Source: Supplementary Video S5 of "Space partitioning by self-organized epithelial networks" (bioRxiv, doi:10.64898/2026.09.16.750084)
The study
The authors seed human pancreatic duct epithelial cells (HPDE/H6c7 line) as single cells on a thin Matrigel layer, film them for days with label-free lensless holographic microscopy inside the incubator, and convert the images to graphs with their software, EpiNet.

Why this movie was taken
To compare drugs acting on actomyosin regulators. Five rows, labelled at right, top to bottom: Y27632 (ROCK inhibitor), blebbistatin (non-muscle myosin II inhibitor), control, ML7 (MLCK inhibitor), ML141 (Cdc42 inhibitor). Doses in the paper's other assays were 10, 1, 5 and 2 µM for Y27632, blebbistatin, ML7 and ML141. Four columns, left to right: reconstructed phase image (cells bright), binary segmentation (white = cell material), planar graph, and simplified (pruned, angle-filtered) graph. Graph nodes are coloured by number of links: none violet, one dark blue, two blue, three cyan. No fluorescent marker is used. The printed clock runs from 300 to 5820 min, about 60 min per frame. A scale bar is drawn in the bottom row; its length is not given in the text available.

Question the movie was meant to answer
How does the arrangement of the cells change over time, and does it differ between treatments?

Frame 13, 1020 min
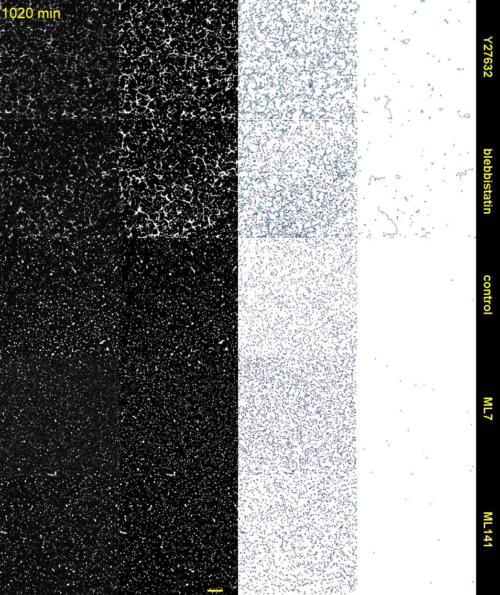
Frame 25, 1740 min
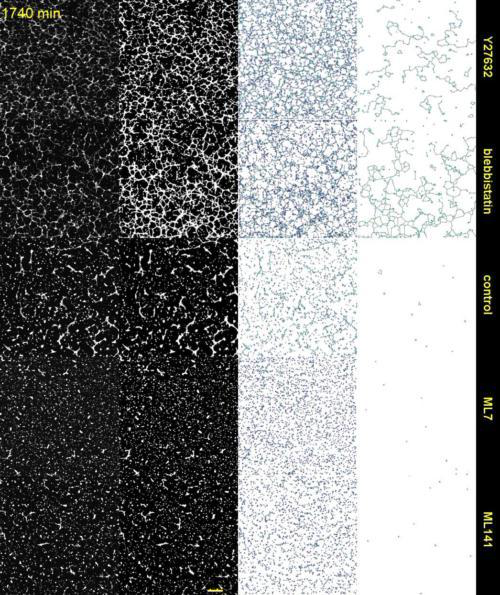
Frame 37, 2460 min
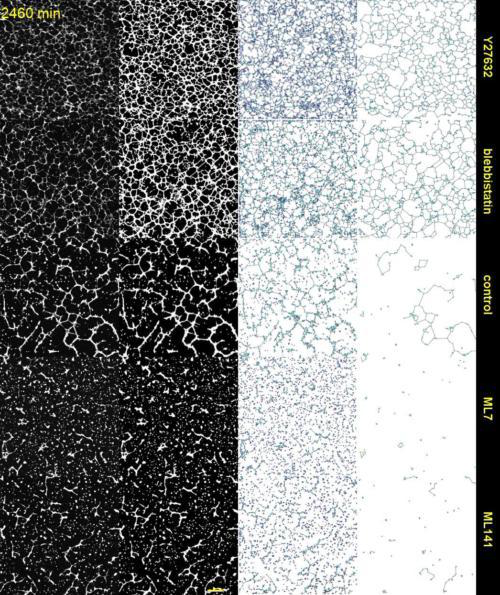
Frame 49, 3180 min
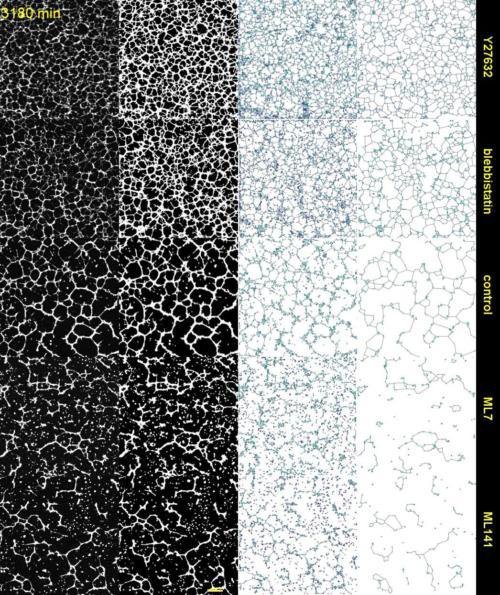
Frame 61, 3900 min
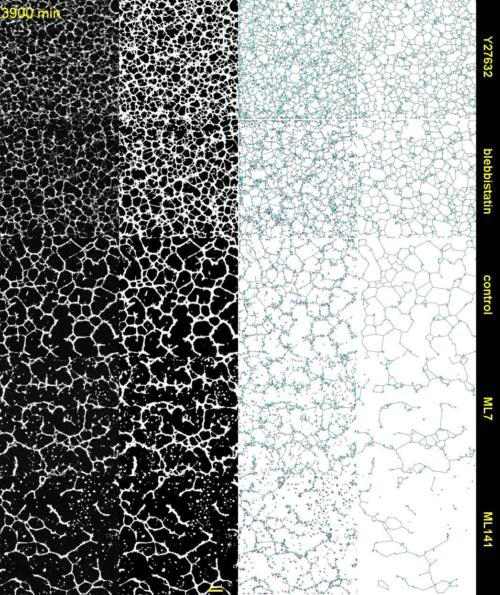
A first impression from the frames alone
An MLCK inhibitor does the reverse of ROCK and myosin II inhibitors, then assembly catches up. Seen: Y27632 and blebbistatin cells link from about 540-660 min, ahead of control, whereas ML7 cells start many hours after control and then quickly make long, thick cords. Established: MLCK and ROCK both raise myosin light-chain phosphorylation, so simple loss of myosin force predicts the same direction for all three. Inference: MLCK may drive peripheral protrusion or migration while ROCK maintains the cortical tension that delays joining. ML7 off-target effects or fading inhibition could also give a late but nearly normal assembly.

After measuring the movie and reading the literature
MLCK inhibitor slows cell networks; paper already says
In the one filmed field per drug, blocking ROCK or myosin II makes duct cells link into networks sooner, whereas the MLCK inhibitor ML7 delays linking by many hours and leaves a sparser network, as the source paper itself already reports and explains.

Untested first: neither this movie nor the paper text I read contains MLCK knockdown, ML7 re-dosing, phospho-myosin location or contact lifetimes, so the cause of the ML7 effect is inferred. The movie holds one field per drug.

Three drugs that all touch non-muscle myosin II do not push these duct cells the same way. One connected piece holds half the cell material at 23 h with blebbistatin, 33 h with Y27632, 48 h in control and 66 h with ML7. ML7 lags control at 3 of 3 thresholds, and in 4 of 4 quadrants for 10% area. The first reader's central observation is real in this field.

Parts need narrowing. The earliest delay is small: 21 against 18 h to 2% area, one ML7 quadrant overlaps control at 5%, and a second control film falls between the two. ML7 recovers in amount, with about nine tenths of control's cord length, but not fully in form: 25 detached pieces against 7, and 23 meshes against 47 when meshes cut by the field edge are counted. Loops wholly inside the field, 8 against 28, overstate this. Its largest piece also falls apart in 5 of the last 24 frames. A late crop in Video S6 repeats the leftover pieces but not the mesh deficit against its paired control. Cords are no thicker than in control.

The source paper reports all of this: lag and percolation times (49 h control, 69 h ML7), replicate plots, a myosin-phosphorylation blot, shape and motility, and a scheme with ROCK and MLCK acting on different myosin pools. The reader's mechanism is essentially the authors' own. In keratinocytes, too, ROCK and MLCK inhibitors both lower myosin phosphorylation yet shift cortical stiffness in opposite directions, although there both reduce migration.

Rivals remain. ML141 gives nearly the same early curve, so such a delay is not specific to MLCK and off-target slowing is open. Fading drug could contribute, but the main field has not become control-like by 97 h. Lower cell density is unlikely: spot counts are indecisive, and the paper's 5 h graph shows more, not fewer, ML7 nodes (by eye).

One loose end: the paper says assembly time varies inversely with motility, but its own plots put ML7 median speed and short-lag diffusion no lower than control. The slightly smaller motile fraction and lower long-lag displacement may rescue the claim. This is a small refinement of a reported result, so the score is low.

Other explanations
1. ML7 off-target or general slowing. For: one drug, one dose; the Cdc42 inhibitor ML141 gives nearly the same early area curve. Against: pMLC falls, dose called non-cytotoxic, later growth as fast as control. Likelihood 0.3; not excluded.
2. Inhibition fades and normal assembly resumes. For: area is nearly a delayed control curve; S6 closed meshes equal one control crop. Against: at 97 h, well beyond the delay, the main field still has about half the meshes and 25 detached pieces. Likelihood 0.25 as contributor.
3. Lower cell density. For: fewer early spots in ML7 with a fixed cut, 347 against 481; adaptive cut 269 against 346. Against: counts converge by frame 14-22; the paper's 5 h and 25 h graphs show visibly more, not fewer, nodes in ML7 than control (by eye), though some may be segmentation noise; a common seeding concentration is stated. Likelihood 0.1.
4. Segmentation or display. For: low contrast in the ML7 phase panel. Against: 3 of 3 thresholds agree; visible in the raw column. Likelihood under 0.05.

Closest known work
Source preprint 10.64898/2026.09.16.750084 (opened): same finding, same movie, same mechanism; nothing of the first reader's claim is left as new.
Nearest other paper opened: PMC6934852, skin keratinocytes with Y-27632, ML-7 and blebbistatin. Same: both kinase inhibitors lower pMLC in primary cells yet differ in pMLC location, and ROCK inhibition lowers while ML-7 raises cortical stiffness. Differs: both reduce migration in 3D collagen; no network assembly.
Seen in search only, not opened: PMC4559901 (stress fibres), PMC2685374 (ROCK-II and junctions in pancreatic epithelium). A remembered fibroblast paper on MLCK against Rho-kinase is a lead only; the id tried was not in the open collection.

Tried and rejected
Thicker ML7 cords: equal width. Full catch-up: rejected by meshes and detached pieces in the main field. My first loop ratio of 8 to 28: narrowed to 23 to 47 because of the field edge. S6 as support for fewer ML7 meshes: withdrawn after counting. Local patch: rejected for 10% area, 4 of 4 quadrants; not at 5%. Threshold artefact: rejected, 3 of 3. Spot counts for density: undecided. S4 as a motility test: too few cells. Largest-piece fraction before 20 h ignored, since one speck dominates.

